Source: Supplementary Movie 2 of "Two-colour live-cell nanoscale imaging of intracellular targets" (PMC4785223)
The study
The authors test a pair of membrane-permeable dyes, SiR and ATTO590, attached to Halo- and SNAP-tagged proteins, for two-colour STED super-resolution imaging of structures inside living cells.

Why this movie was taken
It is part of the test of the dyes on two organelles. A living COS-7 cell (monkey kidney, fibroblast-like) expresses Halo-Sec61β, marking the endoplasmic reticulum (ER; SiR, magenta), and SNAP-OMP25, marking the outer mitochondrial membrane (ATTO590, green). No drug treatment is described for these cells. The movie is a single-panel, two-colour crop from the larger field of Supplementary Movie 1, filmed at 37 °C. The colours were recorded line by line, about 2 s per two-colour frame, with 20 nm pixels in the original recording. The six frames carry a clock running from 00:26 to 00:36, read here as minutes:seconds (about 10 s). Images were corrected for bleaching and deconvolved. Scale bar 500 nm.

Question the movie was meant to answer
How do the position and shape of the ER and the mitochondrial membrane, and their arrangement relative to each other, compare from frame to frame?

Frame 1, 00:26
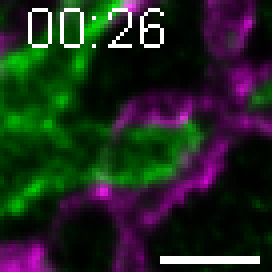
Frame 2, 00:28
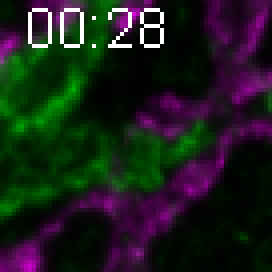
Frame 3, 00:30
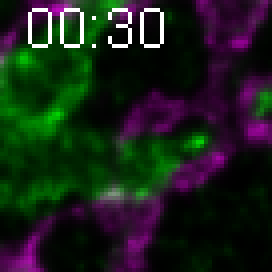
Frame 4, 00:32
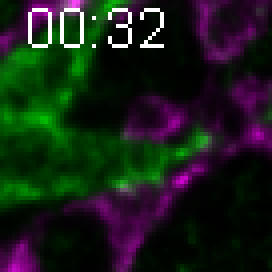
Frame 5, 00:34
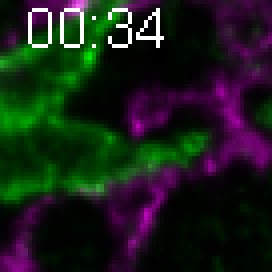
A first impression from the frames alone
The later neck forms near a boundary already marked by an ER strand and a weak OMP25 ridge. Frames: at 00:26 a faint Sec61β strand and a weak OMP25 ridge cross the base of the still-wide lobe, and a trace of mixed label remains there at 00:28. At 00:34 the wide body ends in a shoulder close to that place, and at 00:36 a narrow, dim bridge lies roughly 100-150 nm tipward of it, with ER on both flanks. Everything distal thins while everything proximal stays wide. Established: ER tubules can cross mitochondria at future constriction sites. Inference: the boundary may have been set before any narrowing. It could be an ER-marked site, or the lobe and body could be two abutting mitochondria whose junction is merely exposed as the lobe shrinks. The second reading would make the 'neck' a gap between organelles. In Movie 1, ER often crosses the wide base without narrowing, which limits the constriction reading.

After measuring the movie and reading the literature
An old ER strand lies near later narrowing
In one mitochondrion, a strand of endoplasmic reticulum lay across the base of a wide lobe for 28 seconds without pinching it, and the lobe then thinned from its tip back to near that place; whether the strand set the place is untested.

This is one event in one mitochondrion, and the tests that would show cause are missing: no depth data, no continuity test, no fission marker, no perturbation and no second event. The one causal prediction I could test came out against ER control. The ER edge and the body's shoulder lie within 80 nm of each other in 13 of 14 frames, but the ER edge drifts tipward while the shoulder stays (Spearman 0.23, p=0.43).

Movie 2 is a crop of Movie 1 with a clock 2 s later; I use Movie 1 times, which add the history before and after.

The ER strand is real. It crosses the lobe base in 15 of 15 frames from 0 to 28 s, far above its surroundings. For about 24 s of that the base is 300-420 nm wide. A second ER crossing in the same cell, the only other one measured, lasted 58 s with little or no narrowing. Crossing alone therefore does not pinch these two.

The OMP25 ridge is not reliable. It stands out in the reader's frame, becomes a dip in the next two, and averages +5 against a per-frame scatter of 9. A border between two touching mitochondria is bright in 12 of 12 frames; the strand site is not, which disfavours but does not exclude two organelles.

The neck is real. The shoulder stays put in 14 of 14 frames from 32 s, 20-100 nm from the old strand; the narrowest point is usually 140-200 nm away. Signal crosses the neck to the end, so separation is not shown. The lobe thins from tip to base, mostly between 20 and 32 s, and its area and summed OMP25 halve. The tail stays sharp and equally bright per pixel, but a body patch gains only about 6%, so where the lost membrane went is unknown. Part of it may have left the focal plane.

The ER crossing is gone at 30 s and one appears at the neck from 32-34 s; that they are the same tubule is unproven. The lobe was already ringed by ER, so nearness is weak evidence.

The paper calls this an ER tubule 'possibly constricting and shaping a mitochondrion'. By eye its Figure 1c shows the frames in another order and omits one; the movie's order is the smooth one. That ER marks sites of mitochondrial constriction beforehand is already reported (nearest opened: PMC9725753). What remains is a tip-to-base order of narrowing, seen once.

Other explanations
1. Two abutting mitochondria (about 10%). Against: a border between two touching mitochondria in the same crop gives OMP25 97-133 against flanks 44-71 in 12 of 12 frames; the strand site averages about 61 against 52-60. For: weakly positive mean contrast and one frame at +21.5. A thin or oblique contact is not excluded. The border used as control was judged by eye.
2. ER squeezes the lobe, as the authors suggest ('possibly constricting and shaping') (about 15%). For: ER on both flanks and across the neck from 34 s. Against: narrowing starts at the tip; no co-movement of ER edge and shoulder.
3. Lobe tilts or slides out of focus (about 15%). For: area and summed OMP25 halve together, the body does not clearly gain what the lobe loses, no z data. Against: brightness per lobe pixel is unchanged (67.4 at 10-22 s, 67.9 at 34-46 s) and edges are not blurred (gradient 33 to 42), so the remaining tail is in focus. This does not exclude that part of the lobe left the plane.
4. Image artefact (strand, neck: under 5%). Whole-field drift is at most about 1 px over 24-34 s; similarity falls steadily with frame separation; crosstalk is low. The authors warn of jagged motion along the slow scan axis for fast ER. Deconvolution and smoothing limit trust in the single-frame ridge.

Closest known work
Nearest opened: PMC9725753, which states that predefined nodes of mitochondrial fission and fusion are spatially dictated by the ER. Same: ER marks the place beforehand. Differs: many events, Drp1/Mfn1 and perturbations; here one event, no marker, no division. 
PMC4785223 (source, opened): same event, possible constriction; no earlier boundary or direction of narrowing. 
PMC3654434 (opened) summarises Friedman et al. 2011 (original not opened): ER wraps constriction sites, and Drp1 depletion does not disrupt constriction. 
PMC5472732 (opened): inner-compartment constriction at ER contacts and conserved sites, independent of the outer membrane, in neurons. 
PMC7478960 (opened): thin tubules (80-350 nm) extend and retract, mainly at ER contacts; there tubules grow out, here a wide lobe thins. 
PMC11245118 (opened): ER-actin at fission sites; warns that general ER overlap must be controlled for. 
Left as new: only the tip-to-base order of narrowing in this one event, ending near an older ER crossing.

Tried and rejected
OMP25 ridge as a persistent boundary. Two abutting mitochondria: disfavoured against a border in the same crop. ER edge holding the shoulder: close in 13 of 14 frames but no correlated movement. Lobe membrane moving into the body: not shown. Blurring of the tail by defocus: not seen. Crosstalk, drift, splicing. ER crossing alone narrows mitochondria: 1 of 1 other crossing measured had width 300-390 nm against a median of 330-380 nm along the organelle, in 10 sampled frames. Correction to my first version: I had written that the upper ER edge stays close to the shoulder throughout; it ends 100 nm tipward at 58 s. A check printed nothing and was replaced by checks.

